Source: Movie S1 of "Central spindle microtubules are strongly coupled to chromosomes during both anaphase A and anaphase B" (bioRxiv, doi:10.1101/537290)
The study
The authors use live fluorescence imaging, laser perturbation and electron tomography to examine the microtubules lying between the two chromosome sets in anaphase, in human mitotic spindles and in C. elegans mitotic and female meiotic spindles.

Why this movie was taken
It is a marking experiment in an otherwise untreated human U2OS cell in mitosis. The cell stably expresses GFP::CENP-A (green, marks kinetochores) and mEOS3.2::tubulin (microtubules; green before photoconversion, magenta after it). A 405-nm laser was used to photoconvert tubulin along a line across the spindle, between the chromosomes; in these experiments this was done 30-60 s after anaphase onset. Time zero on the printed clock is the photoconversion, so earlier frames show the cell before marking. Single panel, spinning disk confocal, 26 frames; the clock runs from -10 s to 40 s, about 2 s per frame. Image size 23 × 23 µm (about 0.17 µm per pixel); no scale bar is visible in the frames supplied.

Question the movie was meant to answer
How do the marked microtubules between the chromosomes behave over time, and how does this compare with the behaviour of the kinetochores?

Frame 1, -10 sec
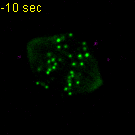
This human cell is in early anaphase: its sister chromatids have already parted and are being carried toward opposite spindle poles. CENP-A marks each centromere, and so the kinetochore built on it. The puncta form two ragged plates, roughly 4 µm apart by my estimate, with the chromatin itself unlabelled. Unconverted tubulin is densest in the two polar half-spindles, where kinetochore fibres and other microtubules converge, and is faint between the plates. That dimness does not mean the midzone is empty; microtubules there are probably sparser and hard to see at this contrast.

Chromosomes separate in two ways: kinetochore fibres shorten (anaphase A) and the poles move apart (anaphase B). From other work, antiparallel microtubules overlap between the chromosomes, where motors such as kinesin-5 and kinesin-4 and the crosslinker PRC1 can slide, elongate or hold them. Midzone microtubules might therefore push chromosomes outward, or merely fill the space they leave.

Photoconversion will mark one stripe of midzone tubulin, so its splitting, shifting, spreading or fading can be compared with kinetochore motion. Ten seconds before that, the spindle has no converted stripe, only scattered background specks, providing a clean baseline.

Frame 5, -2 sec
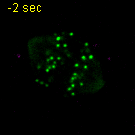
The two kinetochore sets are still separating, and before any mark has been made. Over these 8 s the CENP-A puncta of opposite sets move apart by about 0.8 µm, a combined rate near 0.1 µm/s. The movement is fairly steady, and most puncta within each set keep their arrangement, so the chromatids travel largely together. One set moves farther in the image than the other, so part of this is probably the whole spindle shifting.

The tubulin-rich polar edges spread by only about 0.4 µm, half as much as the kinetochores, suggesting that pole separation (anaphase B) and shortening of kinetochore fibres (anaphase A) contribute about equally; the edges are too diffuse to settle this. Polar tubulin loses nearly half its signal while CENP-A puncta keep theirs, so the fluorophore on tubulin is probably bleaching or switching to a dark state, rather than the spindle leaving focus or disassembling.

The space between the sets has widened without any visible gain in tubulin there. That alone cannot show whether midzone microtubules slide, grow or stay put. No converted stripe exists yet.

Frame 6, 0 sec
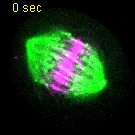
The laser has now marked the midzone: converted tubulin forms a stripe between the separating kinetochore sets, about 9 µm across the spindle and roughly 3 µm along its axis at half its brightness, with a brightest core of 2-2.5 µm. Free tubulin dimers should diffuse micrometres within about a second, so this sharp stripe is probably mostly polymer. Narrow streaks of converted tubulin run along the spindle axis into both chromosome regions, showing bundled midzone microtubules that reach in among the chromosomes. This confirms that the midzone was not empty and weakens my earlier suggestion that its microtubules were sparse.

The half-spindles did not assemble this much polymer in 2 s; their sudden brightness probably reflects 405-nm reactivation of dark mEOS3.2, a display change, or both. In the related protein mEos4b, 488-nm light drives molecules into a dark state that 405-nm light reverses (PMC10933604).

CENP-A puncta are largely hidden by tubulin, though a few at the spindle edge remain near their previous positions. The stripe is still single, providing the starting position for judging sliding, splitting or turnover.

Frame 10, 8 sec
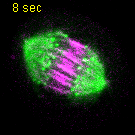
The kinetochore sets keep separating, while the marked midzone microtubules between them have not yet measurably spread. Opposing CENP-A sets move about 0.8 µm farther apart in 8 s, near 0.1 µm/s, and the polar edges spread by about 0.4 µm, so anaphase B could supply roughly half. The converted stripe is still single and about 3 µm long at half its brightness, as at marking. That does not argue against sliding: at kinetochore speed, two antiparallel marked populations, probably driven by kinesin-5-type motors, would be offset by less than 1 µm and still overlap. Growth at unmarked plus ends alone would not move the mark either, so the two cannot yet be told apart.

The clear change is in turnover. The stripe has resolved into discrete axial bundles with darker gaps between them, and converted signal roughly doubles, from a low level, in both half-spindles. Marked midzone polymer moving at kinetochore speed could not have got there, so converted dimers released from less stable microtubules are probably re-entering polymer near the poles, while crosslinked bundles retain theirs. Unconverted tubulin dims at the half-spindles, more likely from bleaching or loss of reactivated signal than from disassembly.

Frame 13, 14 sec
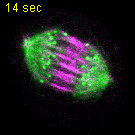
The half-spindles are being carried apart. The polar tubulin edges separate by roughly 0.5 µm in 6 s and opposing CENP-A sets by about 0.65 µm, so pole separation could account for most kinetochore movement here. Early in this interval the poles, kinetochores and bundles also turn together by about 5°.

The marked microtubules now begin to extend along the axis, but unevenly. A central bundle lengthens from about 3.5 to 4 µm, while one at the spindle edge hardly changes. Beside the central bundle, a continuous marked bundle gives way to two offset segments, one nearer each chromosome set. Antiparallel microtubules sliding apart would do this, though neighbouring bundles coming into focus as the spindle tilts slightly could look similar. There is still no general split.

The bundles keep a strong mark at 14 s, so much of their tubulin is long-lived polymer. Converted signal at both poles rises by nearly half over the same 6 s, so the growing overlap there is not just unconverted signal fading away; released converted dimers are probably joining microtubules near the poles.

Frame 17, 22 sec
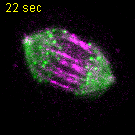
Antiparallel midzone microtubules are now probably sliding apart visibly. The central marked bundle, continuous at 14 s, thins in its middle and by 22 s is two segments, one toward each chromosome set, with centres about 2.3 µm apart. The bundles between it and one spindle edge divide the same way, and both edge bundles lengthen and dim at their middles. Summed across the spindle, the mark has two peaks from about 16 s, 1.6 µm apart, which reach 2.3 µm by 22 s. Loss of tubulin from the middle alone could open a gap but would not carry the segments outward; focus drift could still exaggerate the breaks. The delay makes sense: two overlapping stripes must move most of their own width before they part.

Opposing CENP-A sets separate by another 0.8 µm and the poles by about 0.5-0.7 µm, so anaphase B can explain most of this motion. The marked segments part at close to kinetochore speed.

Converted signal between bundles fades while the bundles persist, supporting faster turnover there. Both poles gain converted signal, consistent with released dimers reincorporating.

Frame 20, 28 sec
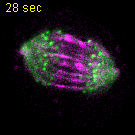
Antiparallel sliding continues across several midzone bundles. Along one spindle edge, the thinning bundle resolves into two marked segments whose centres move from about 2 to 2.4 µm apart; the central pair separates by another 0.5 µm, to nearly 2.9 µm. The opposite edge bundle reaches toward both chromosome sets with a dimmer middle.

Opposing CENP-A puncta part by 0.5-0.7 µm, near 0.1 µm/s, so the marked segments move in the same direction at a comparable or slightly lower speed. Pole separation slows to only about 0.1-0.2 µm over these 6 s. Most kinetochore movement must therefore now come from shortening of the kinetochore-to-pole distance (anaphase A), and marked midzone microtubules are approaching the poles along with the chromosomes.

The whole spindle also rotates by about 10°, with poles, kinetochores and bundles turning together. That fits a mechanically coupled structure, probably turned by uneven cortical pulling on astral microtubules. Rotation alone cannot separate segments, though accompanying tilt could alter which bundles are in focus or hide some pole movement; kinetochore separation shows no matching slowdown.

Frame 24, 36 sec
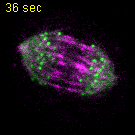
Sliding of antiparallel microtubules in the central midzone is now well supported: the two halves of the central mark separate from about 2.9 to 3.5 µm in 8 s, while opposing CENP-A puncta part by 0.6-0.8 µm. Both therefore move at nearly 0.1 µm/s, and each marked half keeps a roughly constant distance from its kinetochores. Microtubules and chromosomes are probably travelling together, though this cannot show which pushes which. The halves at the first edge separate by a similar 0.6 µm, and the opposite-edge bundle breaks into two segments without their centres clearly moving apart.

The poles part by no more than about 0.3 µm, so anaphase B probably supplies under half of the kinetochore separation here, with shortening of the kinetochore-to-pole distance supplying most of it. The marked halves also move closer to the poles, so midzone microtubules are not simply carried by pole separation.

A short bundle beside the central pair loses mark mainly from its equatorial end, and the bundles nearer the opposite edge fade. Microtubule turnover, bleaching or focus drift could explain this as the spindle turns back by about 5°.

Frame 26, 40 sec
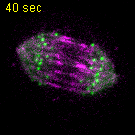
Sliding apart of antiparallel midzone microtubules continues to the end of the movie, still in step with the chromosomes. In 4 s the central marked halves separate by about 0.4 µm, to roughly 3.8 µm, while opposing CENP-A puncta part by about 0.4 µm. Each central half keeps nearly the same distance from its kinetochores, and the poles hardly separate (0.1-0.2 µm).

The halves at the first edge part by a further 0.2-0.4 µm. The opposite-edge segments, whose centres I could not see separating earlier, now seem to do so, though one is too faint to place well. Summed across the spindle, the two marked populations gain only about 0.1 µm in these 4 s, so the bundles are not all moving equally.

Over 40 s one stripe has become two populations, separating at about 0.09 µm/s, close to kinetochore speed. Turnover in place would fade the mark without carrying it outward. The gap is probably still bridged by unmarked polymer, perhaps added at plus ends, which would let sliding continue without losing overlap. Midzone pushing is plausible, but other pulling forces on a coupled spindle could move both similarly; marking alone cannot separate these.

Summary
In this anaphase cell, chromosomes, midzone microtubules and poles moved outward, but not in the same proportion throughout. Opposing kinetochore sets separated steadily from about 4 µm at -10 s to 9.4 µm at 40 s, near 0.1 µm/s. Conversion at 0 s marked one stripe of midzone polymer, which resolved into bundles by 8 s without measurably spreading. Bundles began to extend by 14 s, the mark as a whole became two-peaked from about 16 s, and several bundles were split by 22 s. By 40 s the central halves were about 3.8 µm apart. Antiparallel microtubules sliding toward opposite poles explain this best. After marking, the poles separated by about 1.8-2.4 µm against 4.2 µm for the kinetochores, so anaphase B supplied roughly half overall. Most of that came before 22 s; afterwards the poles parted by only 0.3-0.6 µm, and shortening of the kinetochore-to-pole distance dominated. Converted signal left the equator and accumulated in the half-spindles, while bundles held theirs longer, suggesting mixed stability. New polymer presumably bridges the gap, but no growth was seen. The spindle turned roughly 15° by 28 s, then partly back.

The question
Marked midzone microtubules split into two populations that move outward with the kinetochores at a similar speed. The movie answers this clearly for the resolved bundles of this one cell: compare 0 s (single stripe), 14 s (bundles extending), 22 s (several split) and 40 s (wide gap). From 16 to 40 s the halves part at about 0.09 µm/s, against 0.1 µm/s for the kinetochore sets. At one spindle edge, marks and a nearby CENP-A pair, possibly sisters, both separate at just under 0.08 µm/s. Fainter bundles are uncertain. Why they move together is not answered by marking. In the authors' companion movie of another U2OS cell (Movie S2), cutting the midzone stalls kinetochore separation for about 20 s before it resumes at about 0.1 µm/s, which favours mechanical coupling through the midzone. In human RPE-1 cells, midzone sliding rate tracks chromosome and pole speeds and depends on EG5 with KIF4A (PMC8098747).

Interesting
Marked halves separate by more than the poles do. From 22 to 40 s the central halves part by another 1.5 µm while the poles part by 0.3-0.6 µm, so midzone microtubules move toward the poles together with the chromosomes, during anaphase A as well as B. Their minus ends may lie short of the poles, or flux poleward. Moderate confidence, since polar edges are diffuse and tilt could hide pole movement, although kinetochore separation did not slow to match. Test: label centrosomes, track them with the marks in 3D, and locate microtubule ends by tomography.

Converted signal rises in both half-spindles within a few seconds and reaches about three times its starting level by 26-28 s, while the equator loses nearly three quarters of its own. Released dimers probably re-enter fast-turnover microtubules near the poles. Moderate to high confidence: the converted signal itself rises, so fading of unconverted tubulin cannot explain it, and it arrives too early for sliding; slow conversion by the imaging light is unlikely, since none built up before 0 s. Test: convert cytoplasmic tubulin only, and compare marked-midzone decay with and without taxol.

Split halves look unequal at 40 s: the central bundle is stronger toward one chromosome set, the bundle at one edge toward the other. Bundles may contain unequal numbers of each polarity. Low confidence; tilt could cause it. Test: volumetric imaging of marked halves, with polarity mapping by electron microscopy.

